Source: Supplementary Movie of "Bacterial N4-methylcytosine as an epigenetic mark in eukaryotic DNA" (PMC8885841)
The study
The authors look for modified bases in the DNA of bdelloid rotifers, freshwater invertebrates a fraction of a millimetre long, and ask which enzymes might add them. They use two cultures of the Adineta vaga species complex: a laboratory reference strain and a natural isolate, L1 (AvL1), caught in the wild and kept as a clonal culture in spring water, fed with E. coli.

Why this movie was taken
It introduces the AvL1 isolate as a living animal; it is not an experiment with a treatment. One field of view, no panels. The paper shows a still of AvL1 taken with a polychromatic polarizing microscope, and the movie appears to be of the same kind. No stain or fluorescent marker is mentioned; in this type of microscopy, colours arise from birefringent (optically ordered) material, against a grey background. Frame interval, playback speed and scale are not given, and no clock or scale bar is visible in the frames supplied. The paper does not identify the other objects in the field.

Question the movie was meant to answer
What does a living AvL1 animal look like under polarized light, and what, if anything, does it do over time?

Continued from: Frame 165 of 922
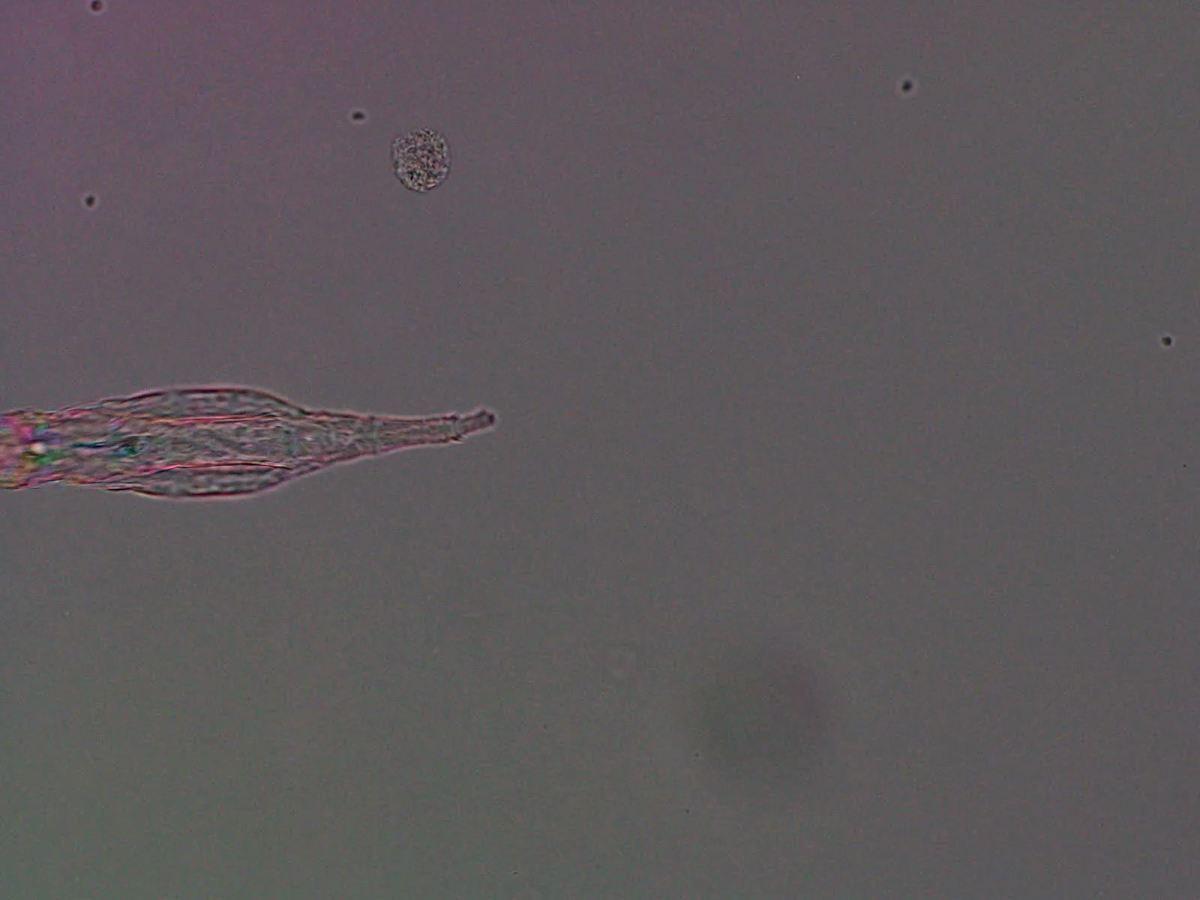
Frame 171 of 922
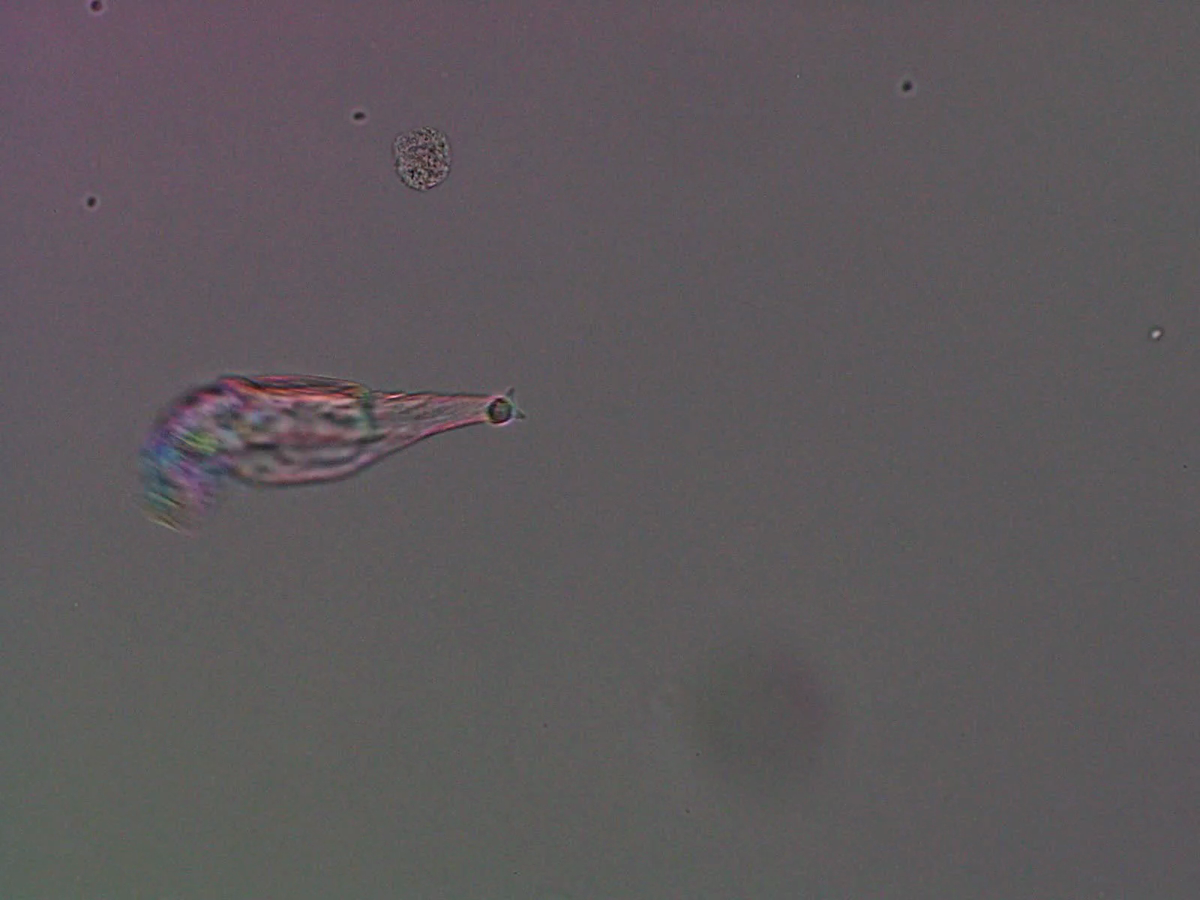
The rotifer completes its third recoil. The trunk first draws back slightly, then the whole head reappears between neighbouring frames and bends sideways. It goes on curling to roughly a right angle while the trunk slows and sharpens, so contraction is probably now strongest in the longitudinal muscles on the inner side of that bend. The foot has lost about a third of its length and grown broader, yet it stays extended while the front crumples. Front and rear therefore shorten almost together, rather than reversing the slow front-to-rear unfolding, which suggests one near-synchronous nervous command.

The foot tip stays at its old position and now shows as a dark, round end, probably the toes or their adhesive pad. The paired spurs, previously ahead of it, have slid past and splay out beyond it. Muscles are probably pulling the spur-bearing segment back over anchored toes, supporting attachment at the toes themselves. No trigger is visible, so what ends each reach remains open.

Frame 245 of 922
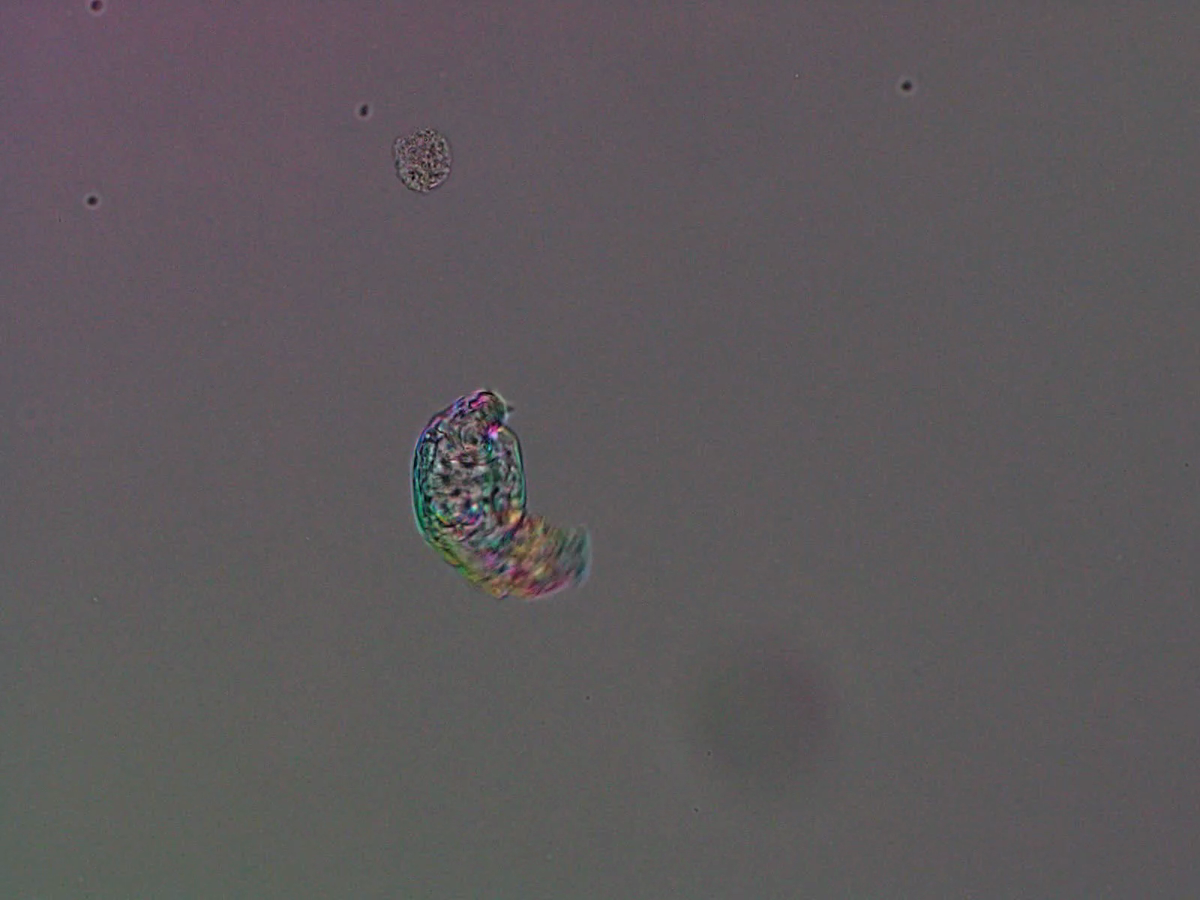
The rotifer makes a fourth reach and recoil around the same toe hold, about a right angle from the third. The earlier recoil bent the head to one side; the animal then swings on its toes and straightens in that direction, so the bend probably aims the next reach. Head and trunk straighten while the foot is still short, and the foot and toe-bearing segment slide out last, supporting front-to-rear unfolding. The lengthwise streaks change hue with the new heading, as aligned fibres should.

At full stretch the second patch opens into the mastax: a rounded bulb holding two halves that meet at the midline, each crossed by fine bars, as expected for the toothed jaws of a bdelloid. A thin axial strand runs into it from the head side, probably the lumen or lining of the pharynx, and granular gut begins behind it. The jaws later narrow to an oval, from closing, rolling or a change of focus.

The body then holds near full extension for about ten frames before recoil; with the head out of view, the trigger is unknown. The retraction packs the foot into a strongly birefringent knob, and the blurred head curls toward the same side again, so longitudinal muscles there are probably still bending it.

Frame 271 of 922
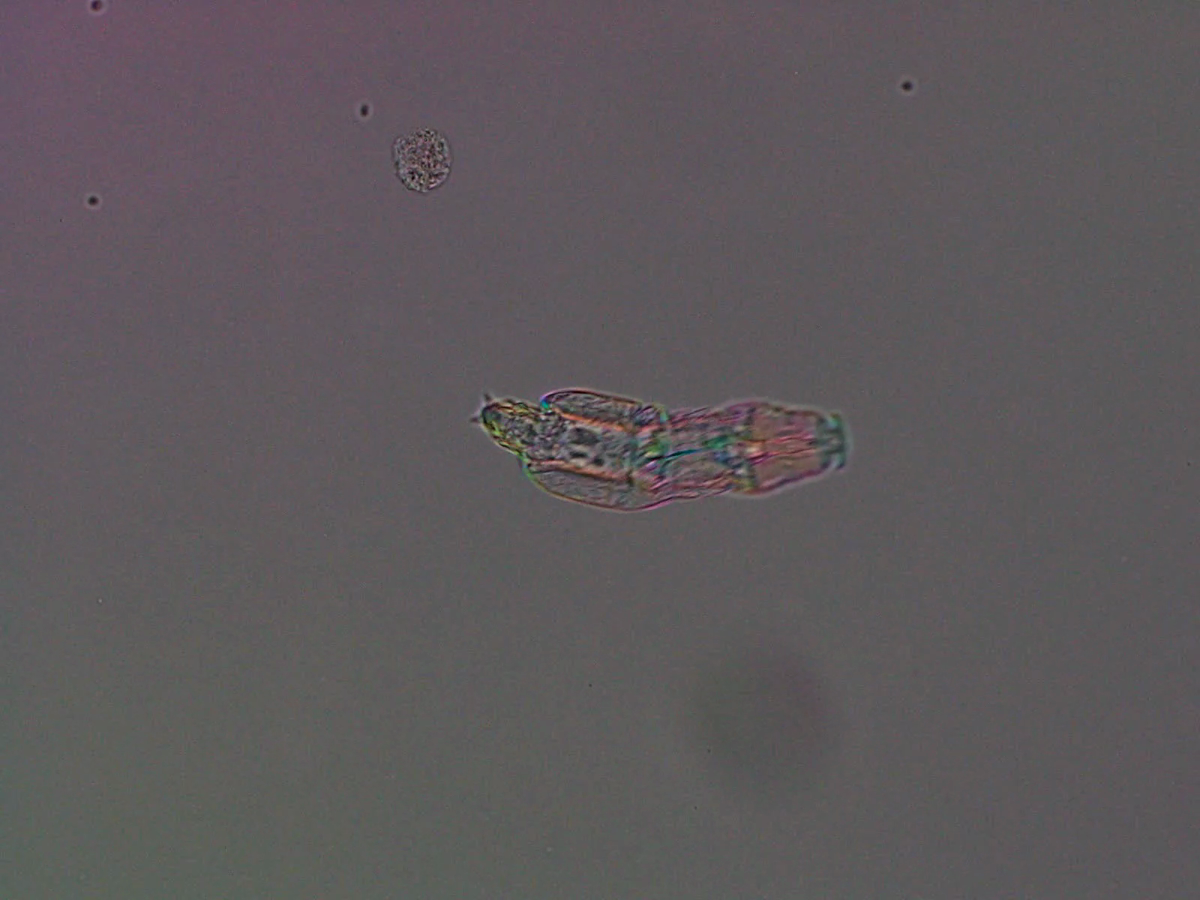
The rotifer starts a fifth reach from the same toe hold, heading the way its head curled in the last recoil. This again fits a recoil bend that aims the next reach. The head leads while the trunk stays folded and upright; then the trunk swings through most of a right angle, and the foot slides out as a short, spurred stump. The distance from head to foot tip roughly doubles, but much of that gain is straightening. Longitudinal muscles on the inside of the bend are probably relaxing, letting cavity pressure open it.

The trunk now shows a granular core, probably mainly gut, between strong lengthwise bands. The pale lobes outside them form the body outline, with rounded rear ends overhanging the foot, so I now favour loose trunk wall and fluid-filled space over ovaries. The head looks softer than the foot; if this is defocus rather than motion, it may be lifted off the surface, which would fit searching without a head hold.

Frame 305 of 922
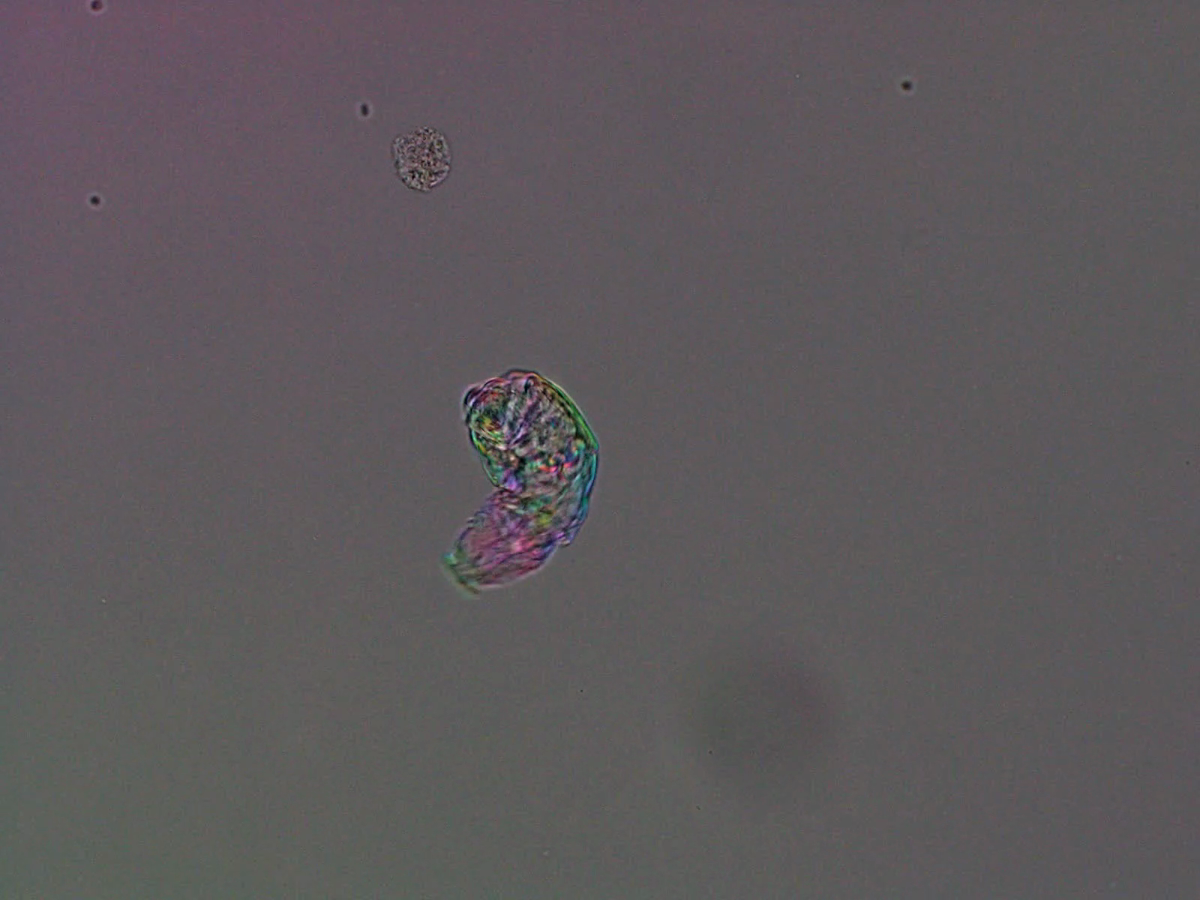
The rotifer cuts its fifth reach short, recoils, then bends further. The foot slides out of the trunk until the body is about a quarter longer, but recoil begins before the foot is fully paid out and with the head still well inside the field. No object touches the head, so neither contact nor running out of slack seems necessary. An internally timed command or failure to gain a head hold fits better, although an unseen stimulus remains possible.

Within a dozen frames the body roughly halves in length while the foot packs into a knob at the old anchor. The head keeps swinging after most of the shortening, well past a right angle from the reach, then sharpens and pushes outward. Longitudinal muscles on the inner side probably stay contracted as the rest relax, starting a sixth reach. Along the outer curve the wall is drawn into a smooth, strongly birefringent band, while the inner side crumples.

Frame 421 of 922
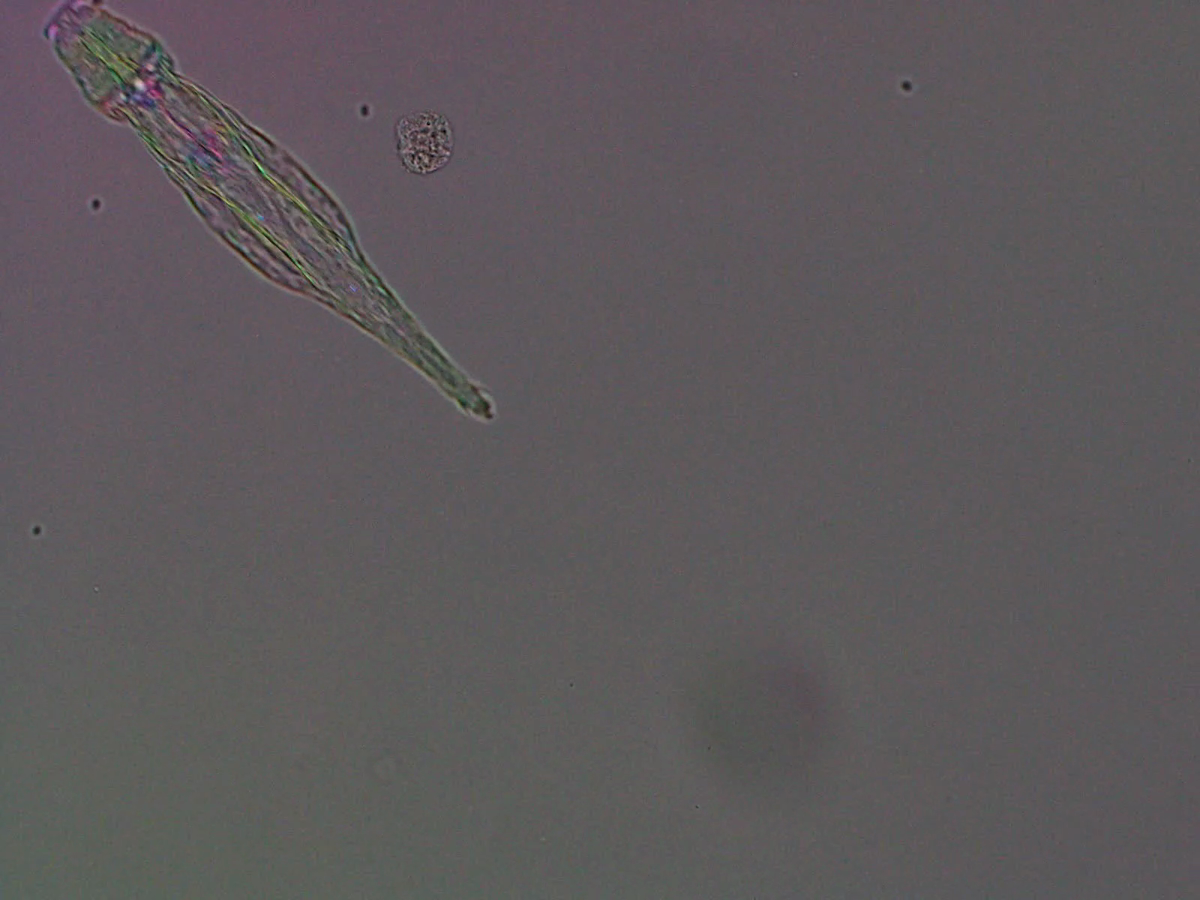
The rotifer completes a sixth reach-and-recoil cycle and is well into a seventh, still tethered by its toes. The sixth reach follows the previous bend; its recoil then curls the head toward a new side, and the seventh heads that way, about a right angle from the sixth. This again supports recoil bending as the aiming step, probably through uneven longitudinal muscle tone. Both reaches open front first and foot last, while the toes stay within a small area. During recoil, the spurs again splay past a dark, round tip, supporting a toe hold.

The right-angle turn shifts the lengthwise streaks and much of the head to nearly opposite hues. Since hue here encodes fibre orientation over half a turn, this is strong evidence that ordered muscle or wall rotates with the body.

With the body now long and slender, the head is distinct from a narrower neck, and the axial strand again links a strongly birefringent patch at the head base to the mastax farther back. In the close relative A. ricciae, straight telescoping from attached toes, alternating with bends made with the foot retracted, is the pattern recorded during what its authors take to be surface scraping for food (PMC11245788). So foraging around a fixed hold now fits best, though no ingestion is visible.

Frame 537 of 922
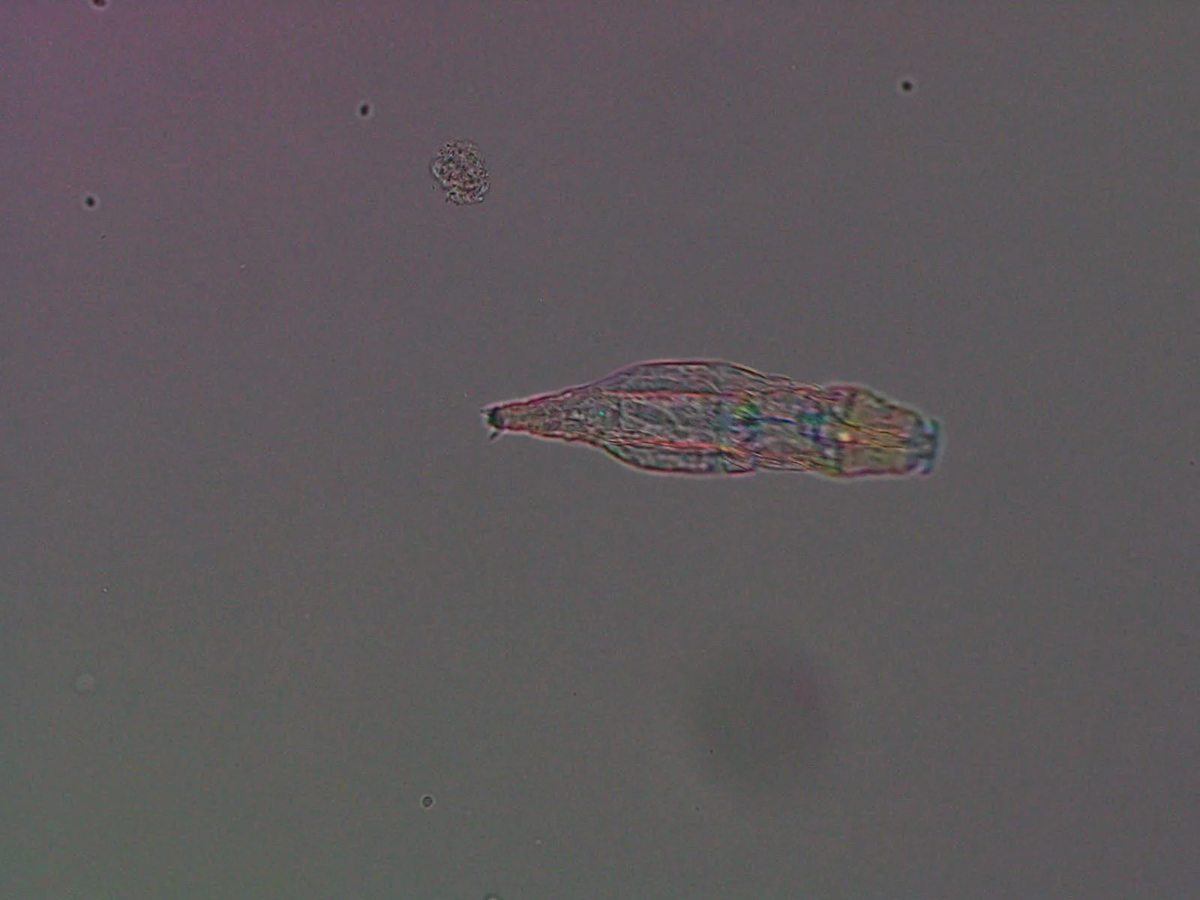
The rotifer finishes its seventh reach and recoil, makes a full eighth, and begins a ninth, still pivoting on toes that stay within a small patch. Each fold again points the head along the next reach. The heading turns by about a sixth and then almost a quarter of a circle in the same sense, so successive casts sweep the surroundings. During the eighth reach the head passes against or very near the granular body yet keeps extending, so that encounter neither stops the reach nor triggers recoil; whether anything is scraped from it cannot be seen. The granular body is pushed outward, then drawn inward with the recoil, supporting displaced water.

As the axis turns, lengthwise streaks and head again exchange hue, while the patches behind the head keep roughly the opposite hue to them. Those patches therefore contain crosswise-ordered material. In the rear patch this fits the crosswise bars of the jaws; in the patch at the head base, circular muscle or the lining of the mouth could give the same signal.

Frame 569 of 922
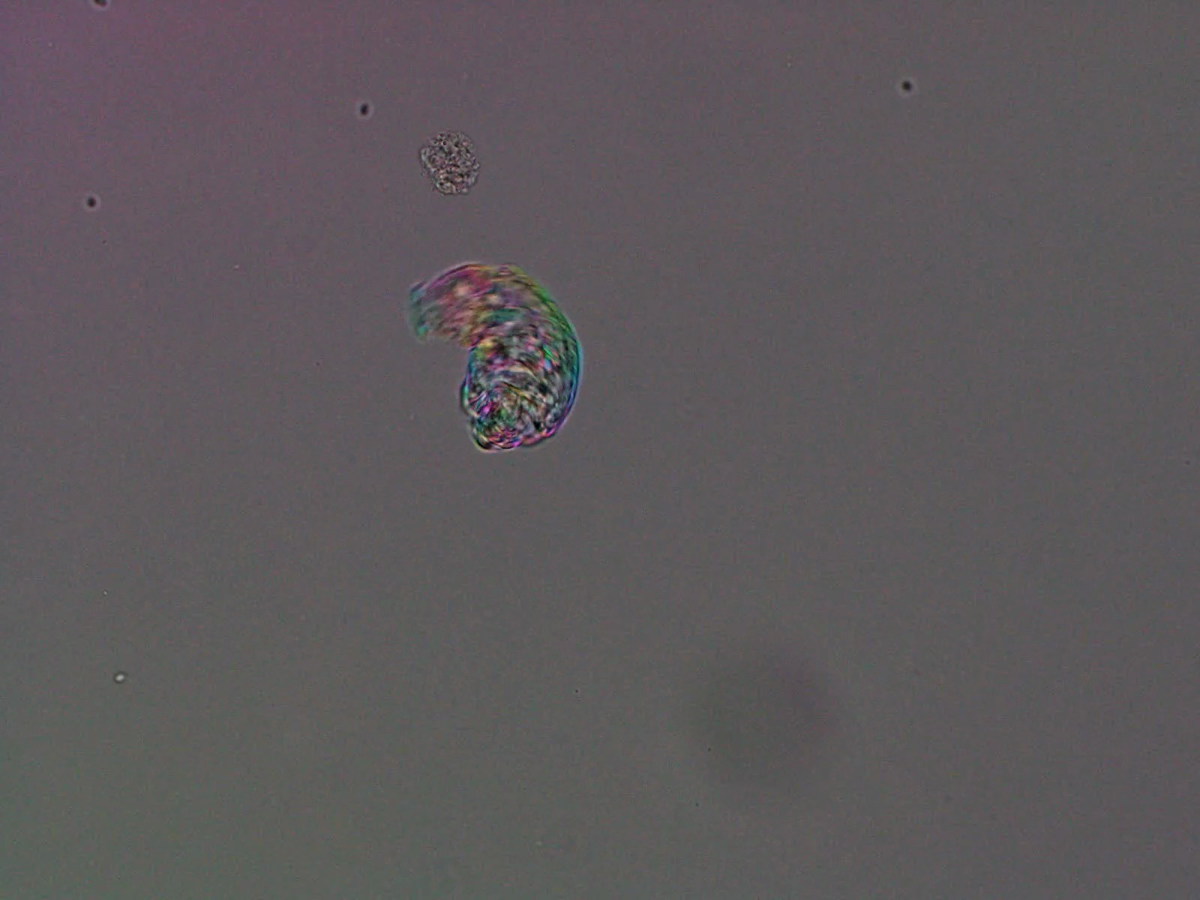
The rotifer completes its ninth reach and recoils into another tight fold, again without a visible trigger. It lengthens by about a third, slowing toward the end, and most of the gain lies behind the mastax while the stretch between mastax and head lengthens only a little. The toe-bearing segment slides out last, supporting foot-last release to cavity pressure. Recoil is then much faster: the whole body shortens and curls within about a dozen frames, as expected if longitudinal muscles contract along its length. The foot packs into a knob near the old anchor, so the toe hold probably survives.

The head keeps curling until it points nearly opposite the reach, apparently back across the side of the eighth, so the one-way sweep I described may not be regular.

While extended, the animal again shows the thin axial strand joining the patch at the head base to the mastax. Its course from mouth region to jaws fits the pharyngeal tube, and granular gut begins just behind the jaws, though no chewing is resolved.

